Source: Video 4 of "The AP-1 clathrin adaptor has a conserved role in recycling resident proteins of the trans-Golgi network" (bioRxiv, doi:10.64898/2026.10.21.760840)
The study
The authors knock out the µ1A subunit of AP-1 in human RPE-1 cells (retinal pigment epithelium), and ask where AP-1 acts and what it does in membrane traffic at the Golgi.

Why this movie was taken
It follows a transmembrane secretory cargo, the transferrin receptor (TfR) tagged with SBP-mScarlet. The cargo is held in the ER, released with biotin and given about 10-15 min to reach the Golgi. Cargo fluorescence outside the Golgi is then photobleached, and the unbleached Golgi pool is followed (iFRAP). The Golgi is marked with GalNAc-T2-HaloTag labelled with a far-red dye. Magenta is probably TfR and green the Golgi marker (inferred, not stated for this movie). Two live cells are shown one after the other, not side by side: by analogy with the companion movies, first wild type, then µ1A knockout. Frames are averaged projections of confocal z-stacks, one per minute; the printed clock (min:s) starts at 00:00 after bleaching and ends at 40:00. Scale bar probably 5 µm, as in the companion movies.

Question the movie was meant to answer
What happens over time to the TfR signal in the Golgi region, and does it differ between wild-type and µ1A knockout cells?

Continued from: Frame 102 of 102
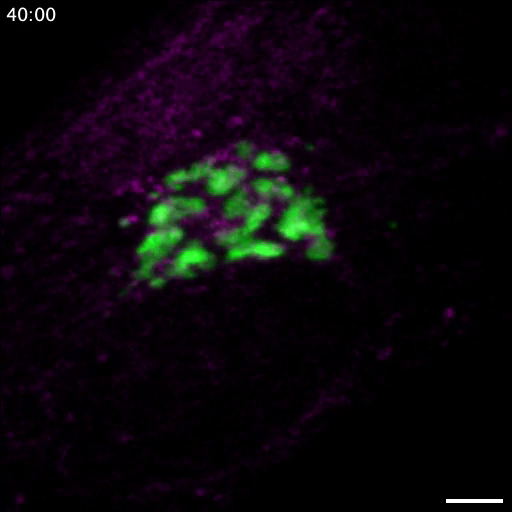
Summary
Newly made TfR, released from the ER, passes through the Golgi, is sorted away from resident enzymes such as GalNAc-T2, and leaves in carriers for endosomes and the cell surface. With TfR outside the Golgi bleached, loss of the Golgi pool reports mainly net export.

In the wild-type cell, TfR starts concentrated in the Golgi, especially in lobes at its edges. Loss begins at once: about half has gone by 7 minutes and four-fifths by 13, with an enzyme-free TfR tubule of about 5-10 µm visible at 8-12 minutes. The remainder fades to about 5% by 28-30 minutes, except for one compact spot.

The µ1A knockout Golgi starts similarly loaded but empties slowly. About 90% remains at 5 minutes, 60% at 13, 45% at 18 and 30% at 29, after which the level barely changes, ending near 25%. About half of that late signal is haze over the Golgi. TfR strands appear by 2-3 minutes, and spots and streaks multiply by 5. A branched tubule leaves one corner from 8 minutes, exceeds 40 µm by 12, is nearly complete at 18 and breaks up by 19.

GalNAc-T2 stays in both Golgis while their elements rearrange. A diffuse and punctate TfR pool appears outside, probably endosomes and plasma membrane.

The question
TfR in the Golgi region falls in both cells, but more slowly and less completely in the knockout. Half is lost in about 7 minutes in wild type and in about 12-16 in the knockout, depending on how haze is treated. At 40 minutes about 4% remains in wild type and, after allowing for haze, 13-15% in the knockout. Strong enzyme signal hides this late remainder in the merged view. Wild-type frames 11, 18, 24 and 51 and knockout frames 62, 69, 80, 91 and 102 show this.

The movie clearly shows that bulk TfR export can proceed without µ1A. The slower rate fits a companion movie of TfR arrival, where Golgi TfR has dropped to under half its peak at about 28 minutes in a wild-type cell but stays near 90% in a knockout cell, and delayed TfR exit in µ1A knockout HeLa cells [PMC11567898]. One cell per genotype and off-scale starting signal still prevent a firm size for the effect. In the companion pair for a soluble cargo, the knockout cell was not slower. Net loss also cannot separate a direct export role from an indirect one, in which AP-1 returns components that export needs [PMC10996651].

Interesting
1. The knockout Golgi grows a branched TfR tubule over 40 µm long that persists for roughly ten minutes; the wild-type tubule was about 10 µm at most and lasted about five. Long cargo strands also appear in knockout cells carrying another cargo. In HeLa cells, µ1A loss gave abnormally long perinuclear tubules that retained TfR, attributed to defective fission [PMC11567898]. The tubule is clear and delayed scission is a reasonable explanation, but one pair of cells cannot prove the genotype link. Faster imaging of many cells, with µ1A re-expression, would test it.

2. TfR drains unevenly: some lobes empty early, while one end of the wild-type Golgi and the nuclear corner of the knockout Golgi empty last and emit tubules. These may be specialised trans-Golgi exit domains. I am moderately confident; trans-Golgi and endosome markers with super-resolution imaging would test it.

3. The knockout's late TfR plateau lies over both GalNAc-T2 elements and the gaps between them, unlike the close match to the enzyme at the start. It could be cargo stuck in the Golgi, cargo returning as fast as it leaves, or recycling endosomes packed around the Golgi. I cannot choose between these. Bleaching the Golgi pool late and watching for refilling, with a Rab11 marker, would separate them.

